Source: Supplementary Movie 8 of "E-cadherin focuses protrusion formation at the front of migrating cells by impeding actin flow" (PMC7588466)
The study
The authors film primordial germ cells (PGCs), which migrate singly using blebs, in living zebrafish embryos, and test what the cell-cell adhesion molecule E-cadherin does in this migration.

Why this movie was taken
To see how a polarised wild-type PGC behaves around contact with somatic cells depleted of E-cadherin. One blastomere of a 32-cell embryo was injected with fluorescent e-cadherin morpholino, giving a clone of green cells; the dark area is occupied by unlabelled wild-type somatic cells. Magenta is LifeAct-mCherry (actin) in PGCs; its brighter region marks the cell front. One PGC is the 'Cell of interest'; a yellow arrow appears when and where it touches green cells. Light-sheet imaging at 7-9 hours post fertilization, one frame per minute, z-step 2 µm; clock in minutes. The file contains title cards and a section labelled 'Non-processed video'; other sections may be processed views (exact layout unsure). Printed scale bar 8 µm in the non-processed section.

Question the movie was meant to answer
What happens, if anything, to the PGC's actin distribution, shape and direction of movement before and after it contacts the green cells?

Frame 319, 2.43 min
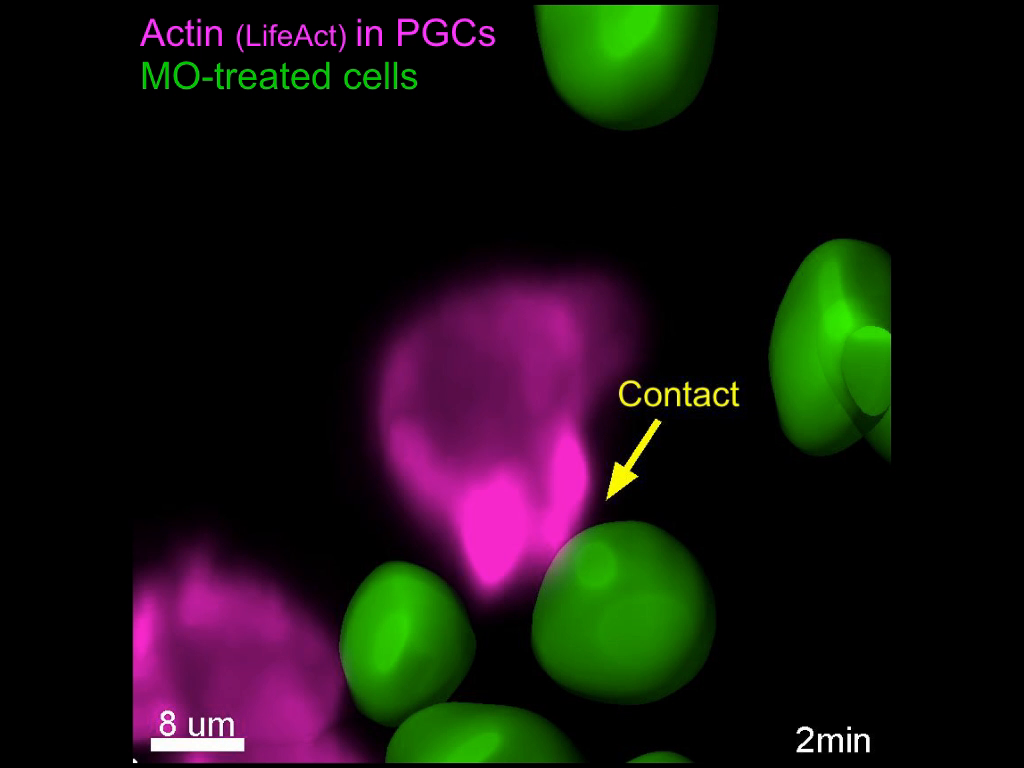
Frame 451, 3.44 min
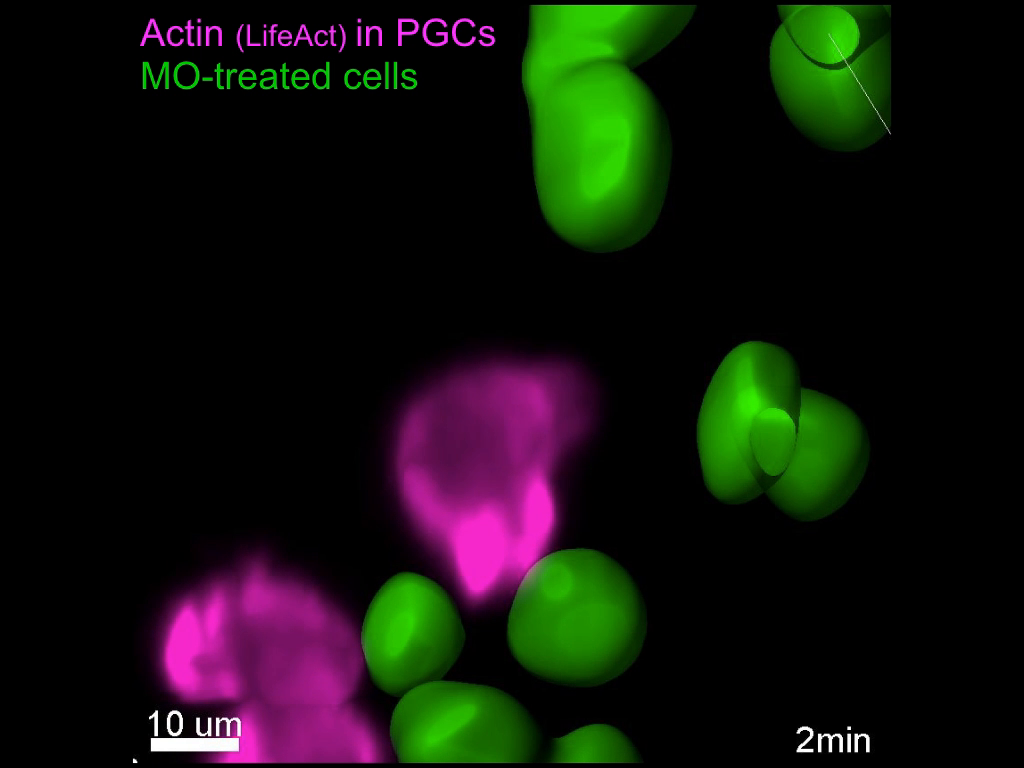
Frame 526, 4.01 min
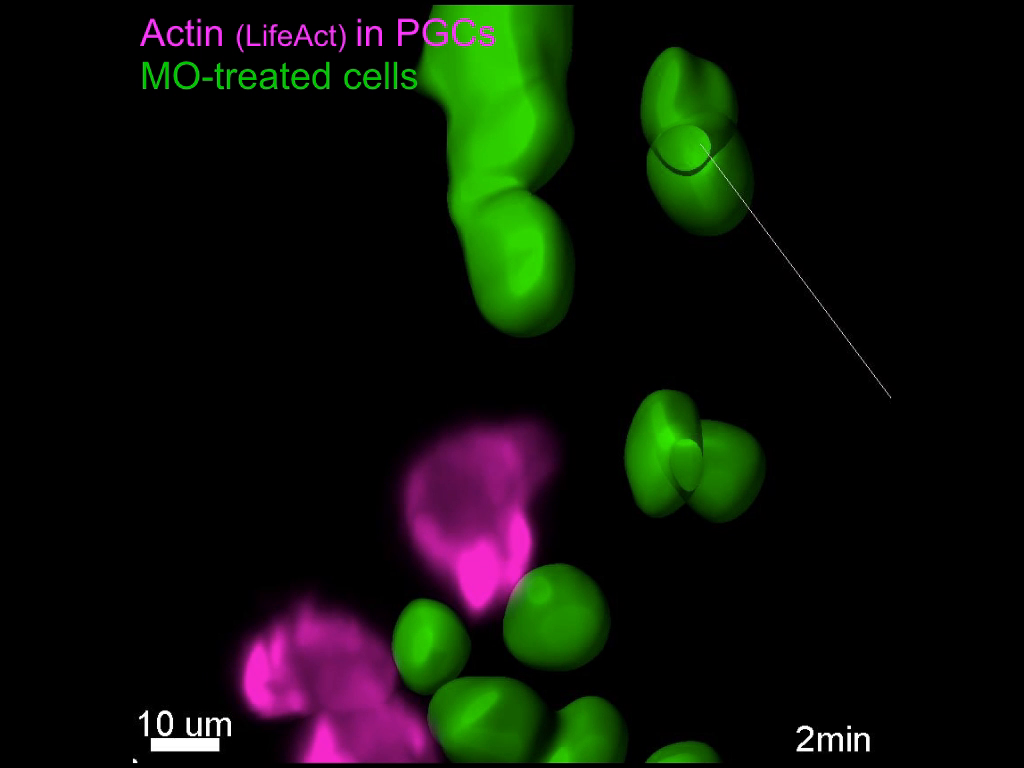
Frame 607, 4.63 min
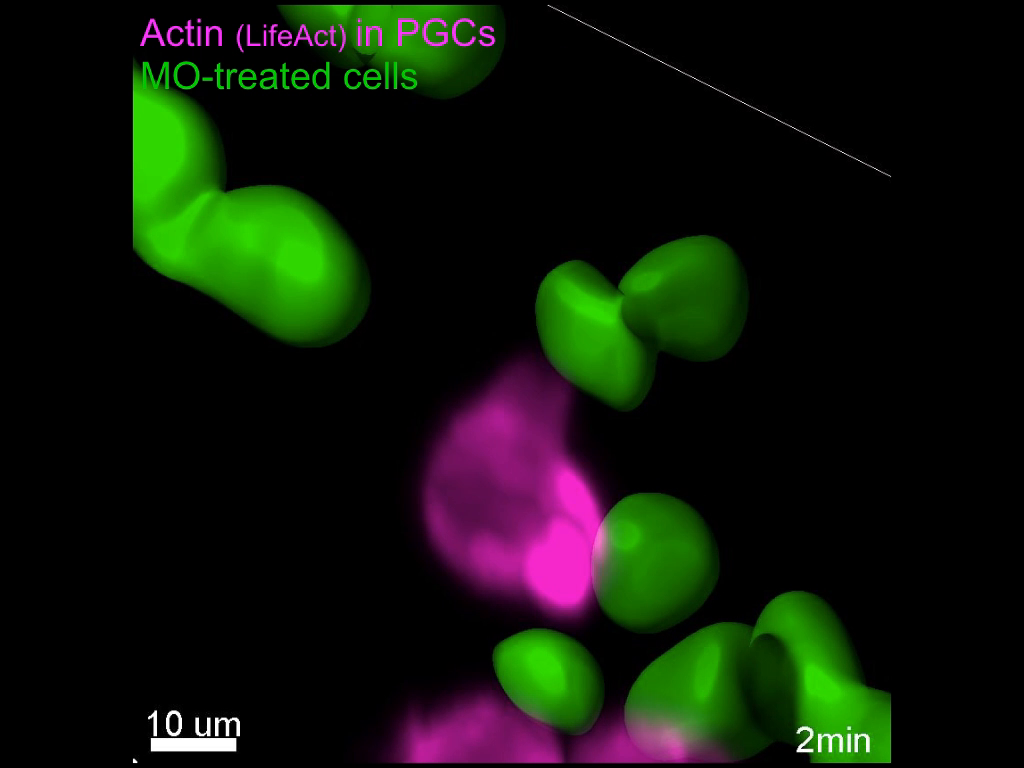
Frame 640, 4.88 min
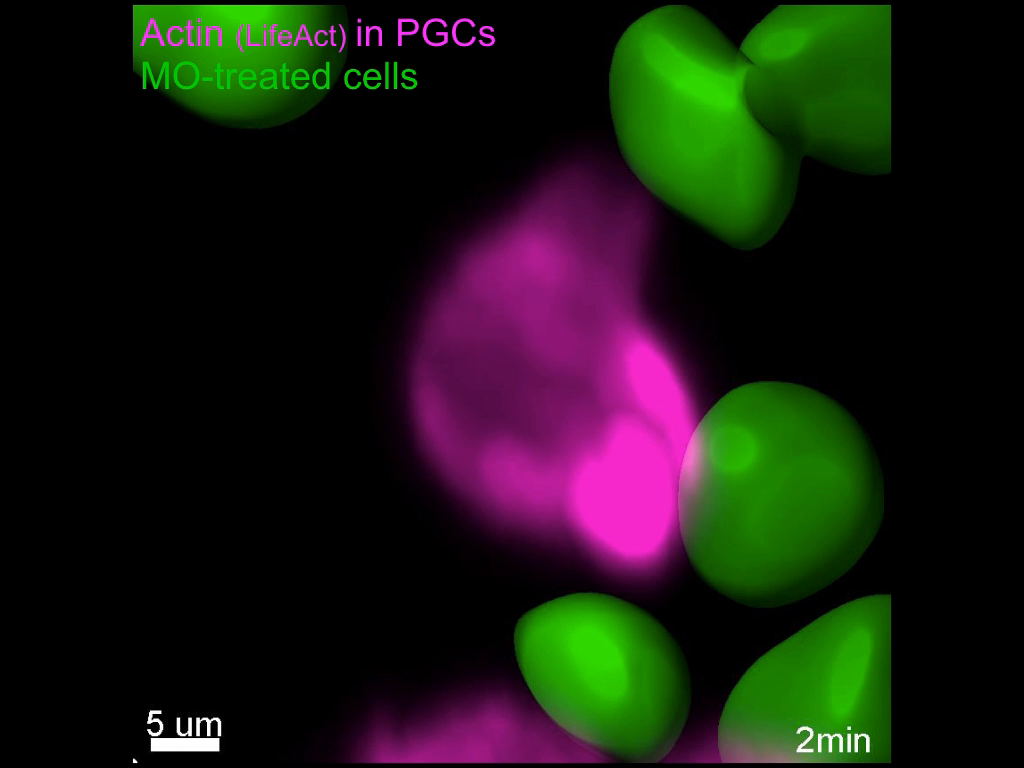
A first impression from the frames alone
Both PGCs leave the contact region in roughly the same direction. Seen: between 2 and 11 min on the movie clock, the cell of interest shifts roughly 20 µm relative to the first depleted cell. Over the same period the neighbouring PGC shifts roughly 10-15 µm in a similar direction, starting beside the second depleted cell and ending clear of it. The two far depleted cells keep nearly constant positions relative to the first, so bulk tissue drift does not explain this. Inference: a local loss of traction or actin restraint would make each cell leave its own contact, but would not by itself give both cells a similar heading. A shared cue such as chemokine, a shared barrier or tissue structure, or clone rearrangement could bias the exit direction, with contact only triggering the repolarisation. The neighbour is partly cropped at 2 min, so its displacement is approximate.

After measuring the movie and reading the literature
Two germ cells exit alike, not together
In one pair of neighbouring zebrafish germ cells, both end up displaced in nearly the same direction from adhesion-depleted cells, but they move at different times and by different routes, so the film gives no evidence that something steered them together, though a fixed local bias is not excluded.

Primordial germ cells run, lose their front and set up a new one. The reader saw one such cell and its neighbour leave E-cadherin-depleted cells in the same direction and suggested a shared cue.

First, what cannot be tested: there is one pair, in 2D, with no visible wild-type neighbours, no chemokine manipulation and no control-clone movie. The cause is therefore open.

The net vectors are as described. From 2 to 11 min, relative to the first depleted cell, the cell of interest moved 24.1 µm at 123 degrees and the neighbour 16.3 µm at 126 degrees. The match survives starting at 3 min, when the neighbour is clear of a third germ cell, and holds within 7 degrees at five of six thresholds (16 at the strictest). Green cells drifted under 3 µm.

The routes differ. The neighbour moved early (10.7 µm, 3-7 min), then stopped and rounded. The cell of interest first slid sideways over the second depleted cell and ran upward only from 7 min, 20.0 µm. Their steps do not match (weighted cosine 0.09), whereas a simulated co-mover scores about 0.87. All time windows agree within 10 degrees only when 8-9 min long.

The neighbour's bright actin already faced up-left before the marked contact (109-132 degrees at 0-1 min), while the cell of interest was moving at -123 degrees. The neighbour's exit is thus not shown to be a contact response. Against a tidy story, its actin later pointed left, then down while it moved up.

The ordinary reading is geometric: depleted cells lie below or beside both, and each leaves on the open side. This is inference. Random headings in a half-plane agree within 15 degrees in 16% of cases, within 5 in 5.5%, so the match is somewhat closer than expected. The two main runs, 4 min apart, also align (105 and 101 degrees), so a fixed tissue or chemokine bias remains at about 12%. The one testable pair elsewhere, in Movie 9, moved apart, though its labelled cell lost polarity.

The paper describes the labelled cell and scores response classes; Fig. 5c leaves the neighbour cropped and unlabelled, and neither Fig. 5, Supplementary Fig. 10 nor the legends compare headings. Turning away from a contacted tissue is known at the gut (PMC4837475), and leaving depleted clones is stated in a review (PMC8260996). What is left is one described pair; exit headings over many contacts, with control clones and without Cxcl12a, would decide.

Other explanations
1. Static directional bias (chemokine or tissue path) shared by both, contact setting only timing: about 12-15%. For: time-shifted runs align (105 vs 101 deg). Against: CoI ran roughly the other way just before contact; neighbour halted at 7-11 min; step cosine 0.09 (a single shared cue acting at the same time is disfavoured, a static one is not excluded).
2. Bulk tissue or camera drift: under 5%. References move 1.3-2.7 µm, PGCs 12-25 µm.
3. Pushing by clone rearrangement: about 5%. For: second depleted cell's visible area grows from about 5,000 to 17,000 px and it shifts 2.7 µm up. Against: PGC displacement is far larger; growth may be movement in depth.
4. PGC-PGC attraction or following: under 5%. Distance falls 33 to 24 µm by 7 min, then rises to 36 µm; the early approach is mildly for it.
5. Swapped identity: about 10% for the 2-3 min link; under 5% after. The net match holds from 3 min.
The third PGC leaves the crop downward or in depth between 3 and 5 min; direction not resolved.

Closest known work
PMC7588466 (source, opened): same movie, same contact-associated polarity change; no neighbour comparison. PMC4837475 (Paksa 2016, opened), nearest mechanism: PGCs flip polarity and leave the gut on contact (70% rapid flip), modelled as a reflecting boundary, taking longer when surrounded by PGCs; differs in tissue, stage and lack of depleted clone. PMC8260996 (review, opened): states PGCs move away from E-cadherin-depleted clones and reflect from the notochord at intermediate or steep angles; no common headings. PMC4397908 (Cxcl12a and filopodia) seen only in search results. Left as new: only the description of one pair with matched net headings but unmatched timing.

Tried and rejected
Bulk drift and zoom change. Identity swap after 3 min. Threshold choice as the source of the net match. Joint movement, by step tests with a simulated positive control; permuting steps gives cosine 0.22-0.72, so the observed 0.09 is below chance timing, i.e. the cells alternated. With 8 steps chosen after viewing this is descriptive, not proof of alternation. Unweighted step cosines not relied on: several neighbour steps are near 0.5 µm. Green phase correlation in Movies 7 and 9 locked at zero in many steps, probably on static frame or text, so not used as proof of no drift. 3D reconstruction not attempted; the view rotates only at one time point.

